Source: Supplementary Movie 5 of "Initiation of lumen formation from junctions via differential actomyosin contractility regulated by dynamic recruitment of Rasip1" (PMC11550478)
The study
The authors film endothelial cells in living, anaesthetised zebrafish embryos while the dorsal longitudinal anastomotic vessel forms, and ask how junctional proteins and apical membrane come to occupy separate compartments, and what the protein Rasip1 does in this.

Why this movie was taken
It is the wild-type half of a comparison with rasip1 mutants, imaged from about 32 hours post-fertilization. The cells express Cdh5-mClav, a photoconvertible version of the junction protein Cdh5 (VE-cadherin). A 405 nm laser was applied to a hand-drawn region covering half of an existing junctional ring between a stalk and a tip cell. Green is unconverted Cdh5; magenta is converted Cdh5. The area enclosed by the ring is the apical compartment. Single panel, confocal. The printed clock runs from -10 s (before conversion) to 390 s; about 21 distinct images imply roughly 20 s between them. The file does not state which half was converted, and no scale is given.

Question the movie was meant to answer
After half of the ring is converted, how do the converted and unconverted pools of Cdh5 distribute over time?

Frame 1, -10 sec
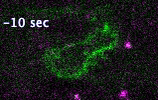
Two endothelial cells, a stalk cell and a tip cell, adhere here along a closed belt of Cdh5 where their sprouts meet to build the dorsal longitudinal anastomotic vessel. Cdh5 molecules on one cell bind those on the other, and in endothelium generally their tails connect through catenins to actin. The membrane enclosed by the belt is the apical compartment, the future luminal surface, so Cdh5 has to be held at the rim and kept out of the centre. Rasip1 is being tested for a part in that sorting, and this wild-type embryo sets the baseline.

Converting half of the belt will mark one pool of Cdh5 by place and time. Marked protein could stay put, slide along the junction, cross the apical membrane or be internalised, while unconverted protein could refill the marked half.

Before the laser, the Cdh5 in the ring is essentially all unconverted. It outlines an elongated, already patterned contact with an interior much dimmer than most of its rim. Cdh5 is unevenly distributed: dense along one long side, concentrated in a patch near the narrower end, and thin along the opposite side, where continuity is hard to judge in this noise. The spots outside the ring in the converted channel predate conversion, so they are probably autofluorescence or unrelated material.

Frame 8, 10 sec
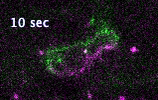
The laser has turned the Cdh5 belt into two marked pools. Converted Cdh5 now traces the long side that was densest before, while the opposite side and most of both ends keep unconverted protein. This switch is photochemistry, not movement. In the middle of the marked side only about 15% of the earlier unconverted signal remains, so later refilling should show; toward the narrow end roughly half remains, so both forms already overlap there, through the laser's soft edge or very early mixing.

About 10 s after conversion, the marked Cdh5 lies mainly along the rim, densest near the narrower end much as before. A faint converted haze, about a quarter as bright as the marked rim, also covers the apical compartment. The unconverted signal had a similar interior haze before the laser, so this may be sparse apical Cdh5 or out-of-focus belt; very fast spread is not excluded. The strong rim signal fits molecules held by trans-binding and probably by actin linkage, though this is too early to exclude slow exchange.

A compact spot in the interior near the marked side carries both forms. It was already bright in unconverted Cdh5 before the laser and gained converted signal only with it, so it is probably a Cdh5 cluster or vesicle rather than autofluorescence. The unconverted half also looks brighter than before the laser, probably a small focus change.

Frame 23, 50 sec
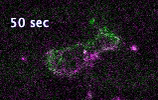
The two Cdh5 pools are mixing along the belt, so part of the junctional Cdh5 is mobile within tens of seconds. Unconverted protein in the middle of the marked side roughly doubles between 10 and 50 s, although still only about a quarter of the signal there, while it falls in the unmarked half. Converted Cdh5 moves the other way: it appears among the unconverted protein at the narrow tip and the broad end, and by 50 s its share along the opposite long side has risen from about a fifth to over a third. The middle of the marked side, farthest from the borders, stays most purely converted.

Bleaching can dim a pool but cannot make unconverted signal rise in the marked side or converted signal rise in the other, so this is true exchange. Its early spread from the borders fits Cdh5 sliding within the junction, probably as molecules unbind and rebind. Local delivery from vesicles could contribute.

The faint haze in the broad apical compartment does not build up, which argues against accumulation there but not against rapid transit; the narrow part is too hazy to judge. This weakens my earlier suggestion that Cdh5 is held in place.

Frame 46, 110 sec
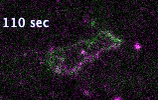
Cdh5 exchange now reaches well beyond the borders, while both pools stay mostly in the belt. The difference in converted share between the marked and unmarked halves falls from about 0.6 at 10 s to 0.27 at 110 s, so more than half of the contrast made by the laser has been lost. From 70 s, converted Cdh5 makes up about half of the thin signal along the originally unmarked long side, in patches, and at 90 s the broad end carries a clear mixture. On the marked side, unconverted protein rises in the middle and most strongly in the curve toward the broad end. Mixing in both directions fits a mobile fraction moving along the junction, probably as adhesive bonds break and re-form.

The exchange is uneven: the middle of the marked side remains about two thirds converted and the slanting edge of the narrow end about two thirds unconverted. Cdh5 there may be more tightly clustered or actin-bound, or simply farther from its source.

The broad apical interior stays dim apart from the persistent compact spot, so Cdh5 is not visibly accumulating there. Brief crossing or vesicle delivery remains possible, since patches on the far side do not reveal their route.

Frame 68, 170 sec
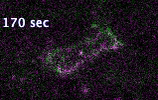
Cdh5 keeps exchanging within the belt, but more slowly than in the first two minutes: the difference in converted share between the two halves falls only from about 0.27 to 0.19. The marked side now carries a patchy mixture along much of its length, though converted protein still dominates toward its middle. The originally unmarked long side is thin, but averaged over this minute it carries nearly equal amounts of the two forms.

Near the narrow tip, converted Cdh5 rises along the lower part of the slanting edge to nearly half of the signal, while the upper part stays about 70% unconverted from 130 to 170 s. That difference may reflect a slower, more tightly clustered or actin-linked fraction, although distance from the border could also explain it.

Mostly unconverted Cdh5 extends from the slanting edge toward a spot beyond the ring, nearly continuous at 150 s. The spot was there before conversion, so it is a lasting structure, perhaps an adjoining junction or a cell protrusion.

The broad apical interior still gains no sustained signal, so exchange continues without visible Cdh5 accumulation there.

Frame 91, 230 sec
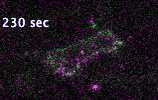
The two Cdh5 pools are near a common mixture around much of the belt, while staying largely confined to it. The gap in converted share between the halves is now about 0.15, a quarter of what the laser made. Unconverted protein has risen along the marked side's curve toward the broad end until the two forms are about equal, and the stretch beside the narrow tip also reaches an even mixture by 230 s. The opposite long side is a faint mixed line. This fits continued two-way exchange along the junction.

The middle of the marked side keeps more converted Cdh5. On the slanting edge, the lower part now matches most of the belt, and only the upper part still leans unconverted, by about two to one. The slightly more mixed look at 230 s is within the noise. A lag restricted to this short stretch could come from slow exchange, distance from the border or local supply of unconverted protein.

The apical interior shows no lasting build-up; new specks beside the marked side at 230 s are too brief to call internalised Cdh5. The spot beyond the slanting edge looks separate from it here. The brighter spot outside the marked side does not inform exchange within the ring.

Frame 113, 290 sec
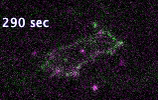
Cdh5 in the belt is now mixed around most of its length, with little net change over this minute. The middle of the marked side, the last stretch rich in converted protein, is close to an even mixture in all three frames. The unconverted signal there has been roughly steady since about 110 s, so its recent change in balance owes more to fading or loss of converted protein than to fresh refilling.

The upper slanting edge near the narrow tip varies from nearly mixed at 250 s to mostly unconverted at 270 and 290 s. Converted signal is low around the unmarked half at 270 s, so that dip is probably frame noise; on average the edge still leans unconverted by about two to one. A slowly exchanging, perhaps actin-linked cluster, distance from the border and local supply of unconverted Cdh5 all remain plausible.

The junctional ring also lengthens by roughly 5% between 230 and 290 s, by extension of the broad end, so the contact is probably remodelling while its Cdh5 exchanges, unless a focus shift has revealed more of it.

The specks seen beside the marked side at 230 s did not persist, which gives no support for internalisation. The apical compartment gains no lasting Cdh5 beyond the old compact spot, so exchange continues to look junctional, although rapid crossing would be lost in this noise.

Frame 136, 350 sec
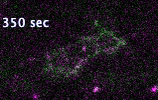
Cdh5 exchange has levelled off: both forms occupy most of the belt, and the gap in converted share between the halves is about 0.1, hardly changed since 290 s. The middle of the marked side carries both forms at 310, 330 and 350 s, with converted protein slightly ahead on average. Unconverted signal there has not risen further, so this is a near-steady mixture rather than new refilling. It argues against a wholly fixed marked pool, while the small remaining gap allows a minor slow or immobile fraction.

The upper slanting edge is more mixed than before, at about 40% converted in 310 and 330 s, close to most of the belt, and somewhat less at 350 s. Whatever slowed exchange there was therefore not absolute. The edge reaches toward the unconverted spot beyond the ring at 350 s; an adjoining junction could supply unconverted Cdh5 there, but no flow from it can be followed.

The belt looks more diffuse by 350 s, with faint mixed haze inside the broad end. Weak signal or a focus shift could explain this, so it is not good evidence of Cdh5 entering the apical compartment. A converted patch beside the marked side at 330 s is gone by 350 s.

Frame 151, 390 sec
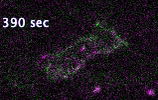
Cdh5 ends the recording redistributed around the belt in both forms, though not perfectly evenly. The long side that began unmarked is traceable at 390 s as a thin line with somewhat more unconverted than converted protein, near 40 to 50% converted over these two frames. Near the narrow tip, the marked side carries a clear mixture at 370 and 390 s. The middle of the marked side, farthest from the borders, is a little over 60% converted in both frames, which is within the scatter of the preceding minutes: exchange there remains incomplete but shows no clear reversal.

The upper slanting edge reaches about 45% converted at 390 s, close to the rest of the belt, which argues against a fully fixed unconverted cluster.

The belt reads more sharply again, so its diffuseness at 350 s was probably noise or focus. Over the recording, the apical compartment shows no clear Cdh5 build-up. This fits a wild-type junction whose Cdh5 is mobile yet largely confined to the rim, probably exchanging along it. Rapid crossing or vesicle delivery is not excluded, and Rasip1's part needs the mutant comparison.

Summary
A stalk and a tip cell adhere through a closed belt of Cdh5 around their shared apical membrane, the future luminal surface. The belt must keep Cdh5 at its rim while its molecules turn over. At -10 s nearly all Cdh5 was unconverted. By 10 s the laser had marked the densest long side, with some overlap already near the narrow end. By 50 s unconverted protein was refilling the marked side and converted Cdh5 had begun to reach the opposite side, where it made up about half of the thin signal from 70 to 90 s. Exchange then slowed and levelled off after about 290 s. By 390 s both forms occupied the whole belt, with the middle of the marked side still a little over 60% converted; the upper slanting edge near the narrow tip, long mostly unconverted, had nearly caught up. The apical compartment gained no clear Cdh5. The likeliest mechanism is a mobile fraction that unbinds, slides along the junction and rebinds, perhaps alongside a small slower fraction linked to actin.

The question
Converted and unconverted Cdh5 go from two separate halves to a nearly common mixture around the belt. The difference in converted share between the halves falls from 0.6 at 10 s to 0.27 at 110 s and about 0.1 after 300 s, with a time constant of roughly 85 to 90 s in this one ring. Unconverted signal rises on the marked side while it falls on the other, so bleaching cannot explain the exchange, though fading and noise make the final gap an uncertain measure of immobile protein. Both pools stay mainly at the rim, and the broad interior stays at about a quarter to a half of rim brightness without lasting build-up, apart from one compact spot. This supports redistribution along the junction, but does not prove the route: rapid crossing or vesicle delivery could be missed at 20 s intervals, and in other epithelia both lateral movement and removal from the membrane redistribute cadherin (PMC3817131). In the rasip1 mutant movie of this study, Cdh5 covers the compartment about as brightly as its boundary, and earlier work found VE-cadherin retained inside about half of mutant rings (PMC8380458); Rasip1's effect on exchange itself needs many embryos of both kinds.

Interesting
First, a compact spot inside the ring was bright in Cdh5 before the laser and gained converted signal only with it, so it is probably a Cdh5 cluster or vesicle rather than autofluorescence. It stays almost in place throughout, while its unconverted signal fades faster than its converted signal, so it may exchange little with the belt. Confidence is moderate for its identity, low for its exchange. Faster volumetric imaging with endosome and apical markers would test this.

Second, the upper slanting edge stayed richer in unconverted Cdh5 than most of the belt until about 300 s, while its lower part caught up by 130 to 170 s. It may exchange slowly or receive protein from the adjoining spot, to which it seems connected at 150 and 390 s. Confidence is moderate for the pattern, low for the cause. Converting that edge or the spot, with and without actin perturbation, would help.

Third, the ring changes shape: its narrow end pinches by about a fifth after conversion and returns to its starting width by about 230 s, the tip becomes pointed, and the ring lengthens by about 7%, mostly after 230 s. The contact may be remodelling, or focus may have shifted; confidence is low. Longer three-dimensional imaging with an apical marker would decide.

